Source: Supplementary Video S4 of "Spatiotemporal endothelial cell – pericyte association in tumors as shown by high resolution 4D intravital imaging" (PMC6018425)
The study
The authors make transgenic mice with fluorescent endothelial cells (vessel lining) and pericytes (cells around vessels), implant a small piece of unlabelled tumour (B16BL6 melanoma or Lewis lung carcinoma) in a dorsal skinfold window chamber, and image the growing tumour vessels in the anaesthetised animal.

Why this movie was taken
It is part of the detailed description of single endothelial cells and their fine processes in tumour vessel sprouts. Green is eNOStag-GFP, a truncated eNOS fused to GFP, which labels the membrane, Golgi and filopodia of host endothelial cells; tumour cells carry no label. Only the green channel is shown, in one panel. The tumour type and any second transgene are not stated for this movie. A Z-stack was taken every 10 min for 4 h (printed clock 0 to 240 min, 25 frames); images in the paper are generally maximum projections. No scale bar is visible in the two frames checked.

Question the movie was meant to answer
How do the endothelial cells at the ends of sprouts, and their filopodia, behave over 4 h in position, direction and shape?

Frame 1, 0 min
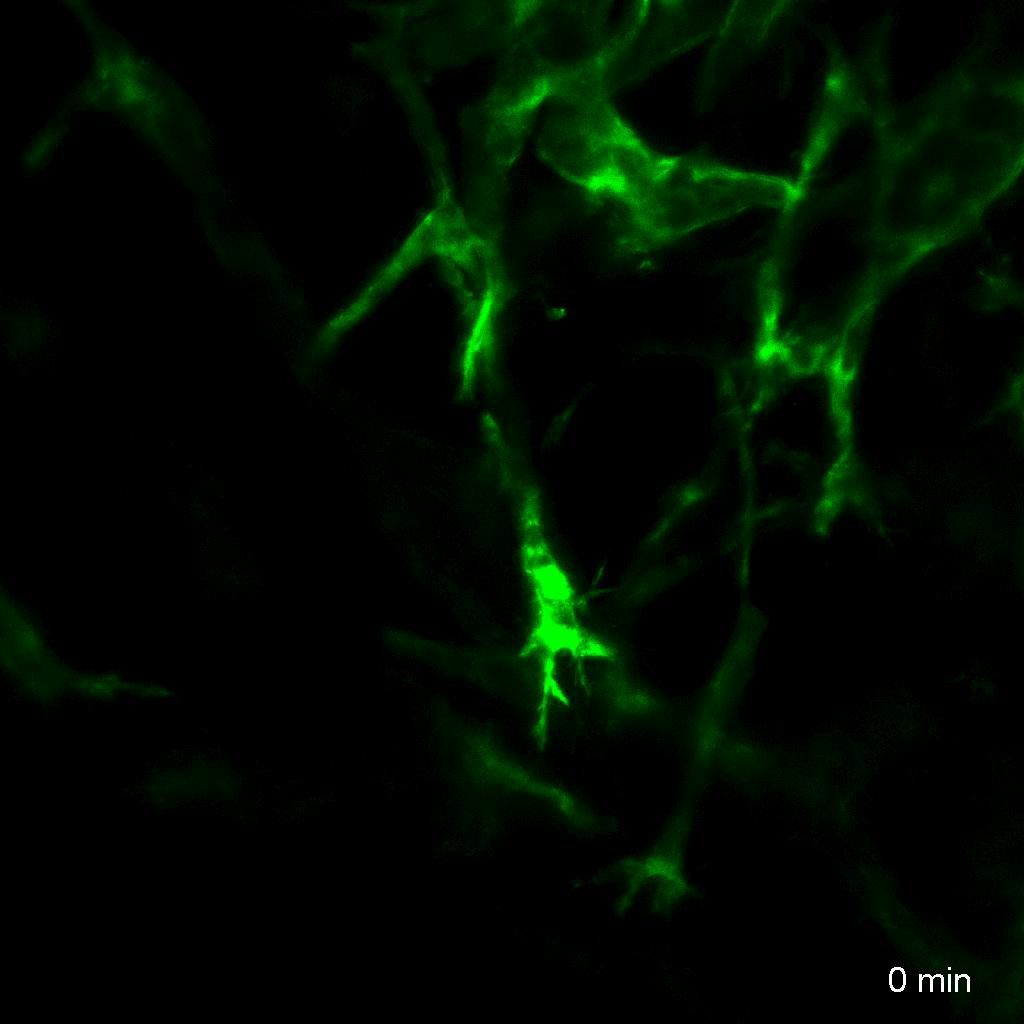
Host endothelial cells are building new vessels into an implanted tumour, and the eNOStag-GFP reporter shows their membranes, Golgi and filopodia. Tumour cells are unlabelled, so the dark spaces are not empty; they probably hold tumour cells, matrix and other stroma. In sprouting angiogenesis generally, tip cells lead along growth-factor gradients while Notch signalling limits how many cells lead (PMC6611798), and their actin-based filopodia sense cues and grip matrix (PMC4528263). The four-hour recording asks whether tumour tip cells hold position, direction and shape, or keep revising them.

At the start, a network of wider endothelial structures gives off several thin sprouts. Three run roughly in parallel, which would fit a shared cue, but a side sprout leaves the endothelium behind the brightest tip cell at an angle, and an outlying sprout comes in from a separate vessel on that cell's other flank. The brightest tip cell has a thick body, spiky side processes and a long forked leading protrusion, so it is probing several directions at once; a stalk process ends just behind it. Its intense body may include Golgi, but expression level and depth also affect brightness. A dimmer sprout ends in a claw-like spread of processes and is tied to the network by a hair-thin strand. Two neighbouring sprouts are already joined near their bases by an irregular bridge, possibly an early anastomosis; overlap in a projection could look similar, and flow cannot be judged.

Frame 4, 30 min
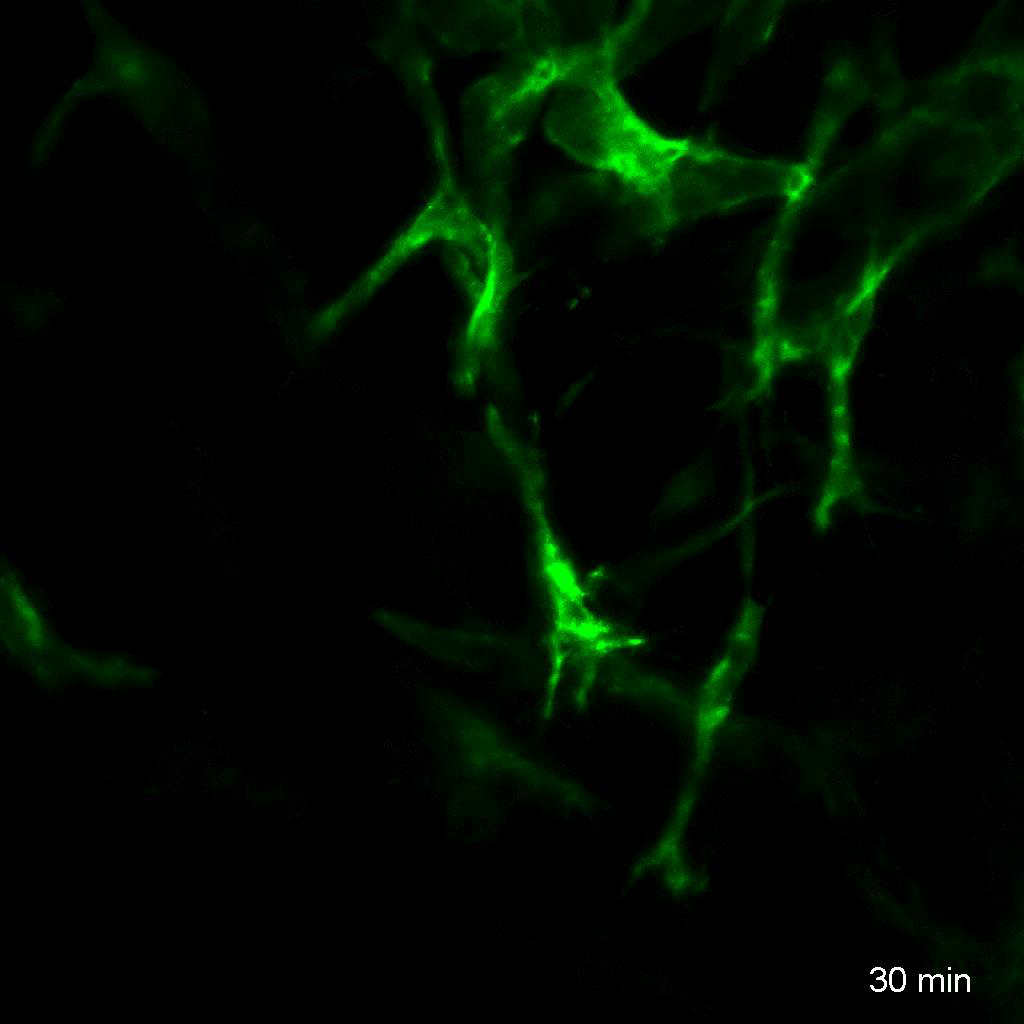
The tip cells are revising their filopodia much faster than their sprouts are advancing. Over 30 minutes the brightest tip cell stays anchored in nearly the same place, but its forked leading protrusion loses its dominance: the cell first gathers into a compact front with short processes, then extends a pointed process sideways, toward the neighbouring sprouts, beside two slimmer forward ones. Probably actin polymerises where filopodia find adhesion or guidance signals, while unsupported ones collapse; neither actin nor adhesions are labelled here.

The claw-ended sprout simplifies from several prongs to a short fork with no forward gain, so probing need not produce elongation. Brighter patches along its shaft could be membrane or Golgi redistributing, or a focus shift.

The bridge between the two neighbouring sprouts persists while changing shape, which favours a real contact over chance overlap, though not a perfused connection. A long thin process near the bright tip cell also becomes clearer, but growth and movement into focus cannot be separated.

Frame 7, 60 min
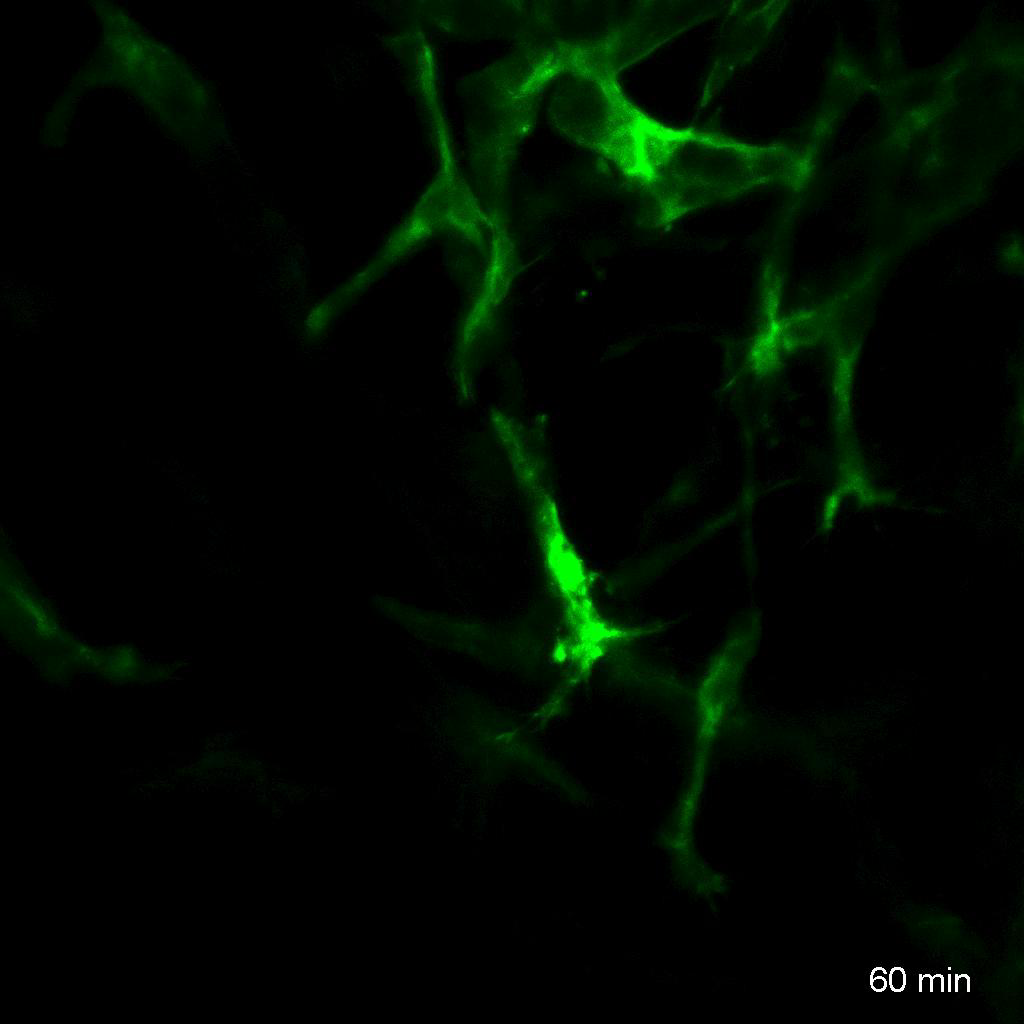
The bright tip cell is now sorting its protrusions, keeping some and discarding others, without moving forward. Its pointed process toward the neighbouring sprouts has persisted and become a longer, finer taper, so it is probably held by adhesion or a sustained cue. The two slim forward processes first lengthen and thin. One then shortens to a dense knob near the cell front, which fits membrane gathering as a filopodium collapses, while a slender process now reaches obliquely the opposite way. The cell is therefore pulled into a two-armed shape and has not chosen a single path.

The dimmer sprout loses its fork to a blunt end, then spreads a foot with tiny spikes, angled to the other side: it has turned with almost no advance. The short sprout beyond the bridge remodels its tip into a clearer fork, also without gaining length.

The bridge still holds after an hour, further supporting real contact; its brighter junction could reflect membrane accumulation or focus.

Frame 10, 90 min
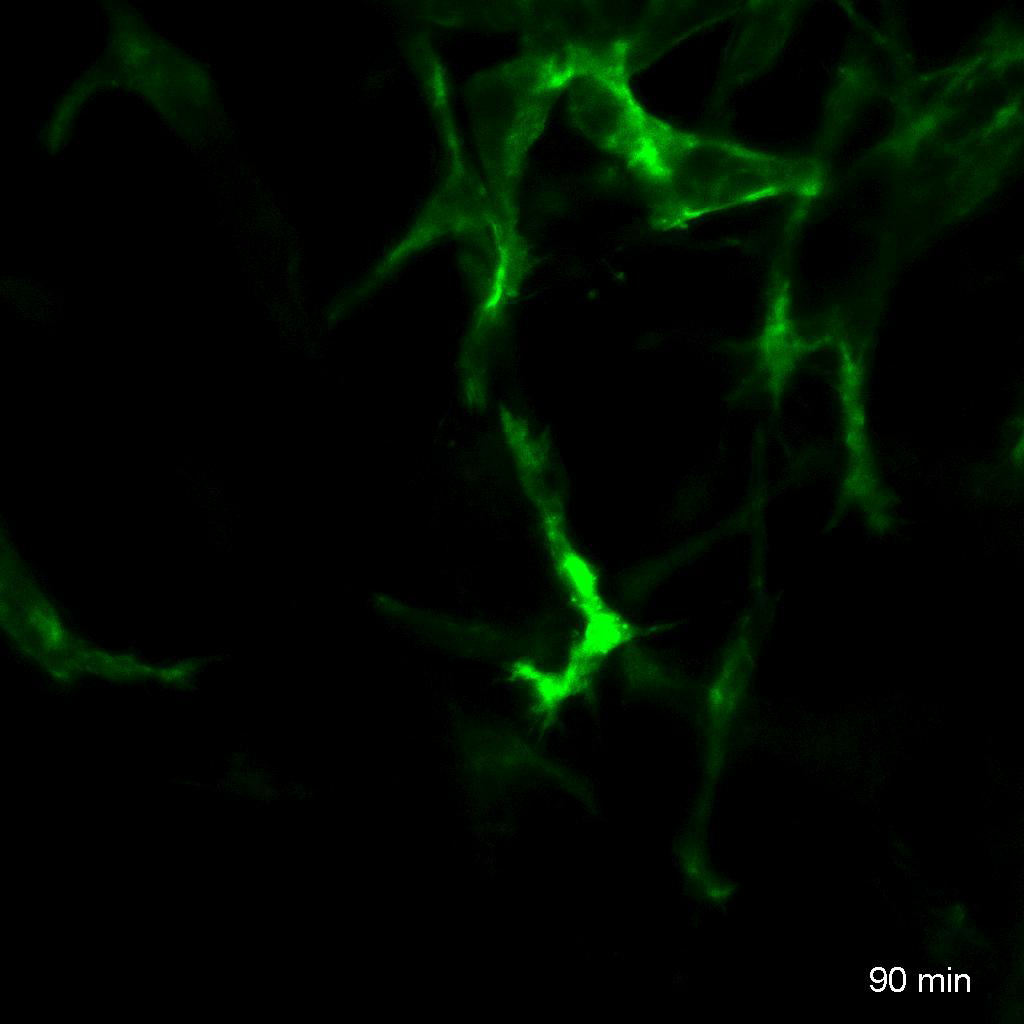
The bright tip cell is now investing in one arm: its oblique process matures from a slender probe into a thick extension of the cell. The process first branches into several fine filopodia, then its end rounds up and thickens, and finally it bends into a hooked, spiky front. Membrane, and probably cytoplasm, have moved into the arm, perhaps because some filopodia gained adhesion. Its reach has not grown, so this is reinforcement rather than advance. The opposite process toward the neighbouring sprouts persists but ends as a fine spike, so the cell now favours one direction without giving up the other. The dense knob near its front has disappeared, consistent with reabsorption.

The short sprout beyond the bridge replaces its distinct fork with a broader, splayed foot, while the dimmer sprout keeps its turned tip and narrows to a toe. The bridge survives as a thinner link, and the endothelium at its junction now radiates spikes, so this contact site is still exploratory rather than a settled vessel connection.

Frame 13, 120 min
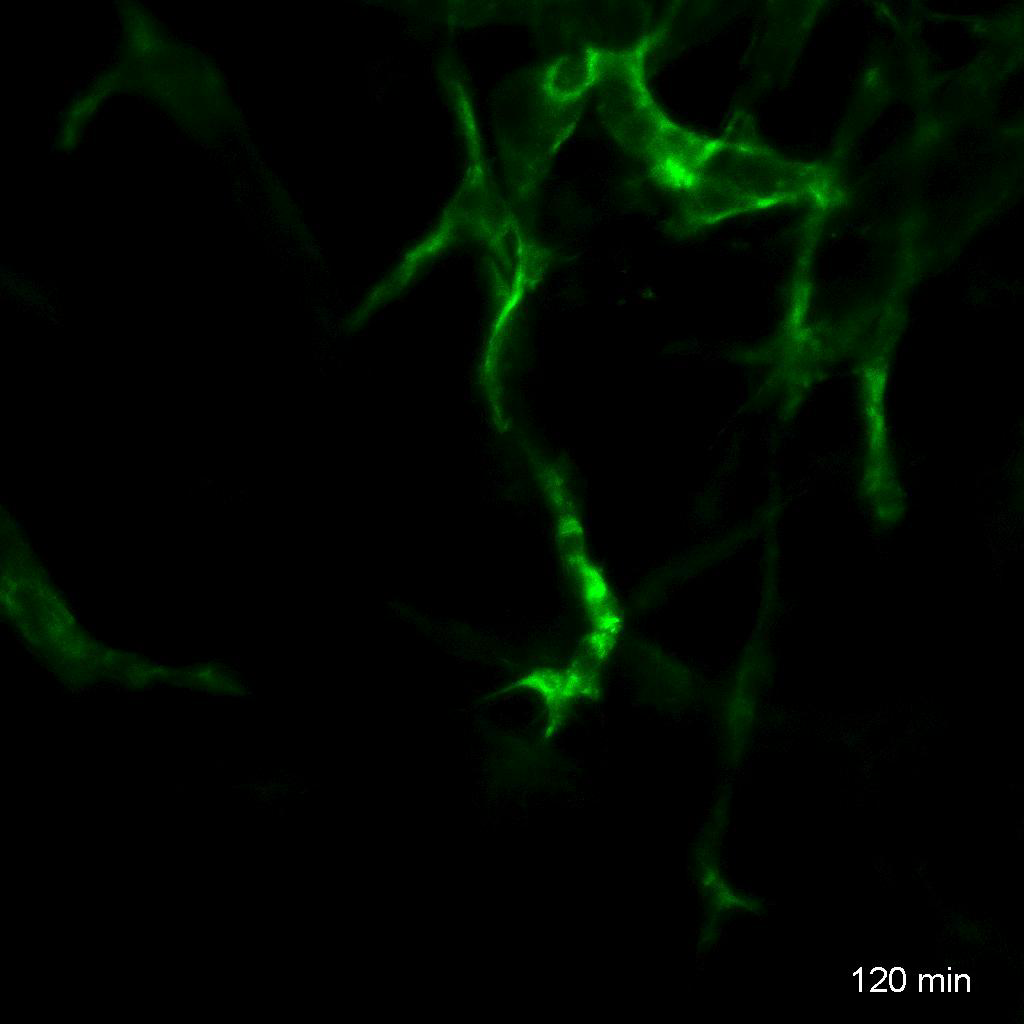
The bright tip cell has now dropped the arm that pointed toward the neighbouring sprouts: that spike shortens to a stub and then disappears, while the other arm keeps probing. Its front fans into fine filopodia, then consolidates into a long fine prong and a shorter forward one, so the choice has narrowed without being settled. Adhesion or a cue probably supports this side better, though the cell body still barely advances. Dark rounded compartments now interrupt its bright membrane; these could be a nucleus, vacuoles or early lumen, which this marker cannot distinguish. A membrane-outlined ring also appears in the parent endothelium, with the same ambiguity.

The bridge loses its distinct thread, leaving short stubs, but a dim continuous signal still joins the two sprouts above an empty gap. The contact has therefore thinned or shifted in focus rather than clearly broken. The junction also sends fine processes the other way, and the short sprout's splayed foot rounds into a blunt end.

The dimmer sprout keeps its sideways toe but adds a forward prong, reopening its choice of direction and gaining its first real ground. The outlying sprout is lengthening too, so sprouts can advance while the most active tip cell is still only probing.

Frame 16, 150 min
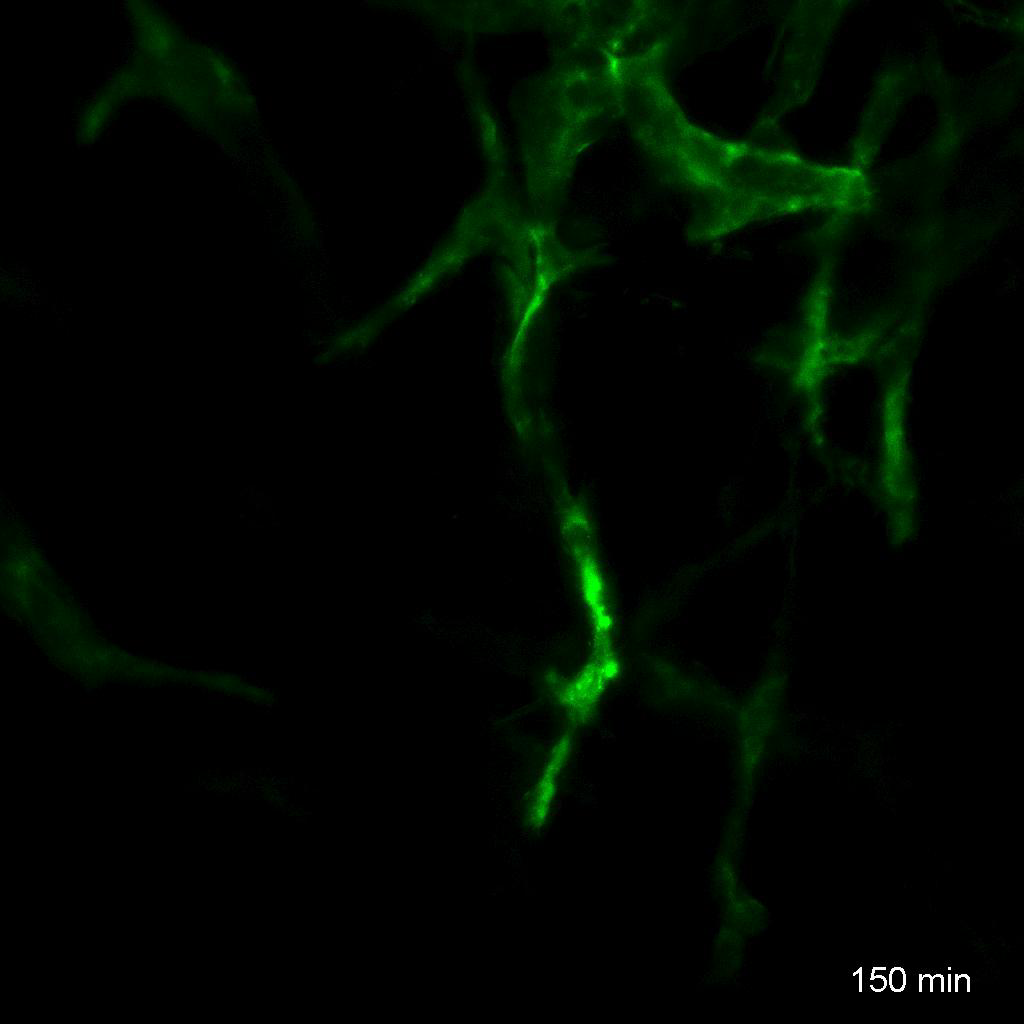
The bright tip cell has switched its leading direction, and for the first time its tip clearly gains ground. Its forward prong lengthens first as a thin, briefly forked filopodium, then thickens into a solid process joined to the cell by a narrow neck, while the long sideways prong shrinks to a faint thread. In half an hour the tip advances by roughly a quarter of the cell's starting length, but the body has barely followed. Probably actin extends the filopodium, adhesion stabilises it, and membrane and cytoplasm then fill it. In zebrafish brain capillaries, tip cells likewise pass from a non-directional probing phase to a directional one, driven there by chemokine signalling (PMC12702683); whether such a cue acts here is unknown.

The bridge between the neighbouring sprouts brightens early into a branched link, then persists more faintly. A second contact now seems to be sought from both sides. The short sprout sharpens its tip and appears to send a thin flank process toward the junction; the junction then extends a curved process, and the two nearly enclose a gap. A dimmer process crosses the same place in projection, so actual touching is uncertain.

The side sprout behind the bright tip cell lengthens about half as far as the bright tip does. The dimmer sprout rounds its toe into a knob while its forward prong broadens and extends.

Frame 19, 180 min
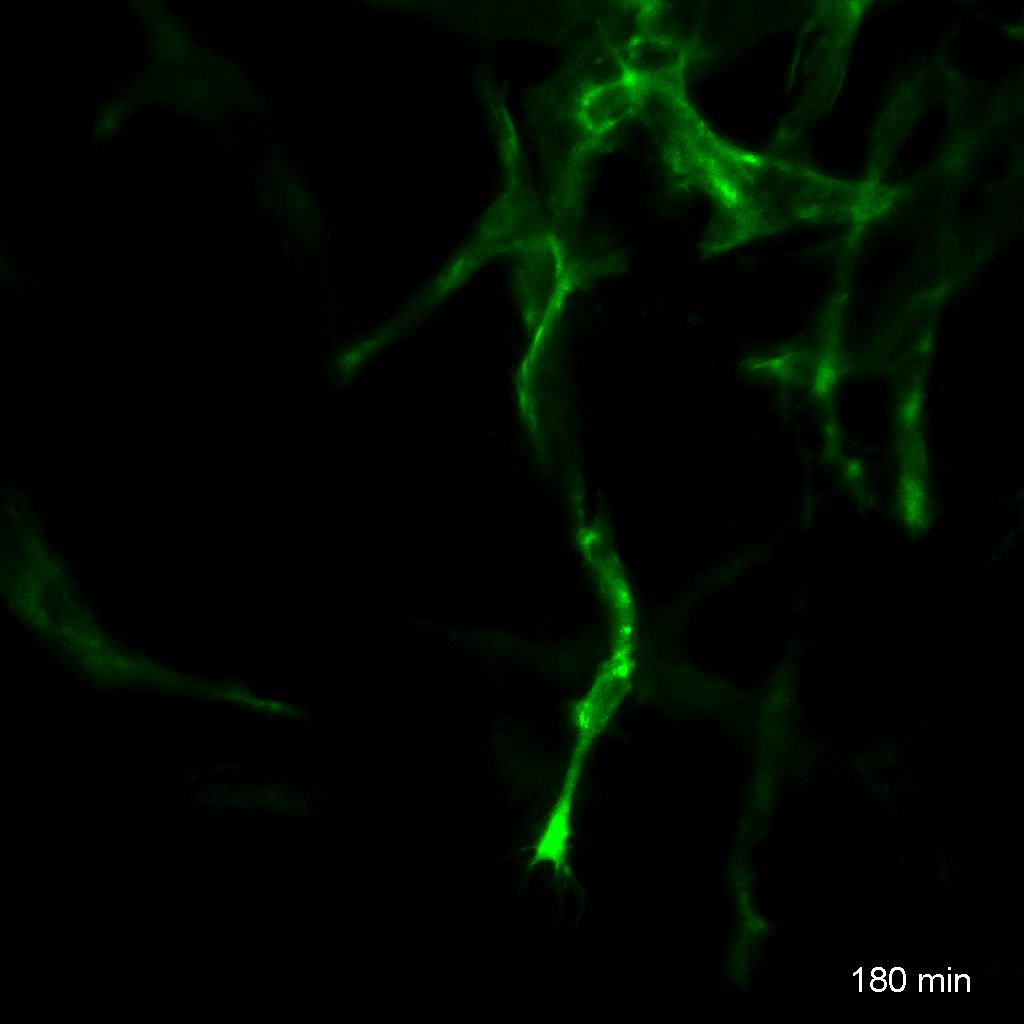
The bright tip cell is consolidating its forward choice, turning the new process into a second exploratory front. The process first thins behind a small bright end, then that end splays sideways, and finally it swells into a dense wedge bristling with fine filopodia, held by a slender stalk. Membrane, and probably cytoplasm, have flowed forward to fill it. The old sideways arm meanwhile rounds up and is absorbed, leaving the cell front smooth and aligned with the new axis. A smooth oval dark compartment, probably the nucleus, lies just behind the slender stalk: the front has gone ahead and the bulk of the cell has not yet followed.

The junction's curved process reaches harder for the short sprout. It sprouts several filopodia, one of which spans the gap as a fine thread; these then fade or withdraw, while the process itself thickens and lengthens into a beaded arm that stops just short of its neighbour. The original bridge fades again to diffuse signal, while a spike on the junction's opposite side sharpens.

In the parent endothelium, the membrane-outlined ring sharpens again, now with radiating spikes and a second ring beside it; these could be vacuoles, early lumen or gaps between cells. The dimmer sprout largely loses its knob and keeps its forward prong without clear advance, while the outlying sprout lengthens again.

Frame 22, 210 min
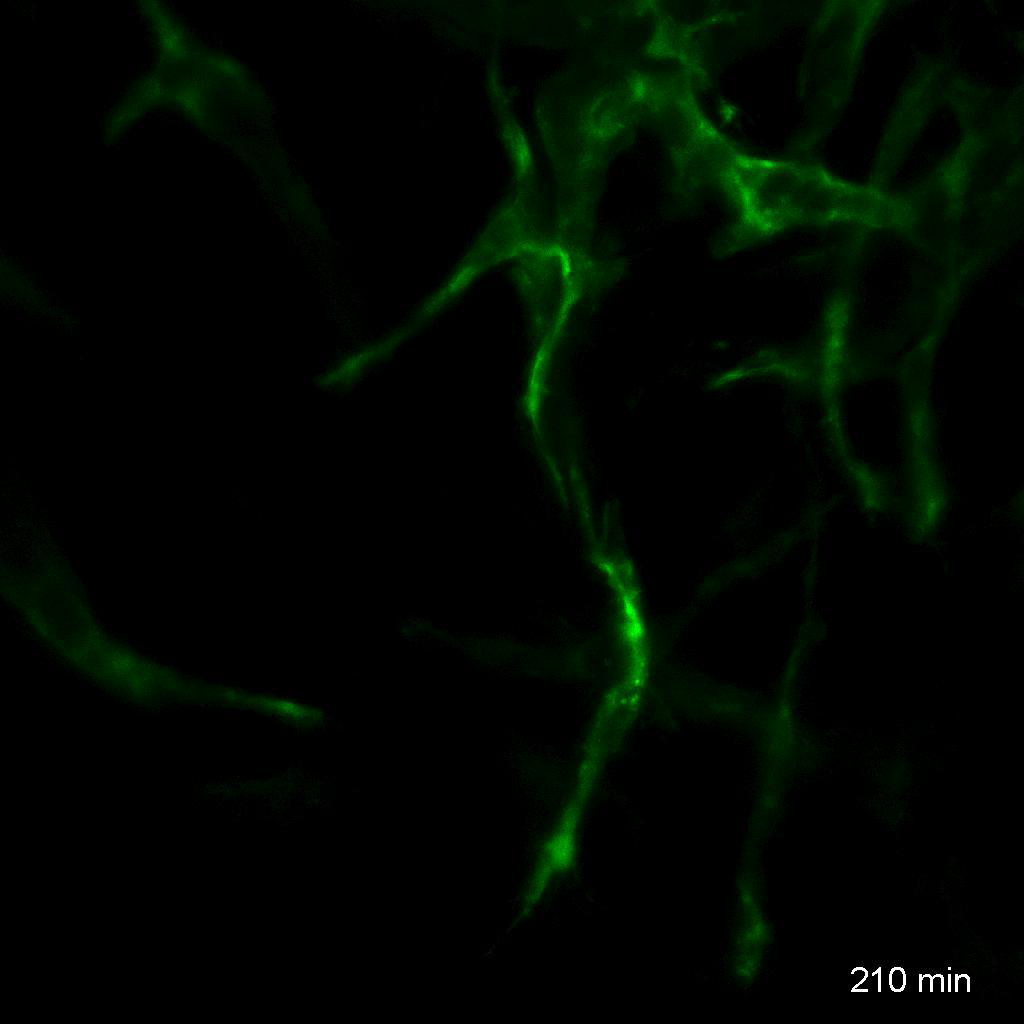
The bright tip cell is now filling in behind its forward choice, and its body has begun to follow. The slender stalk thickens first as the wedge narrows, until body and process form a continuous taper; the spiky front then loses most of its side filopodia and sharpens into one long point with a hair-thin extension. Meanwhile the oval dark compartment, probably the nucleus, slides forward toward the widening stalk with small bright granules around it. Membrane, and probably cytoplasm, have flowed into the stalk, perhaps driven by actomyosin contraction behind an adherent front. The tip gains modestly, and the cell's rear moves forward while keeping fine backward spikes. The stalk process behind it advances too, so the trailing endothelium stays close to its leader.

The junction's beaded arm smooths into a continuous process without reaching further, and briefly touches the short sprout by a thin thread that is no longer visible. Its opposite spike also lengthens. Contact is attempted repeatedly here but not yet stabilised.

The side sprout and the outlying sprout each lengthen a little. The parent endothelium's rings lose their outlines, which weakens stable lumen as an explanation, although focus may contribute.

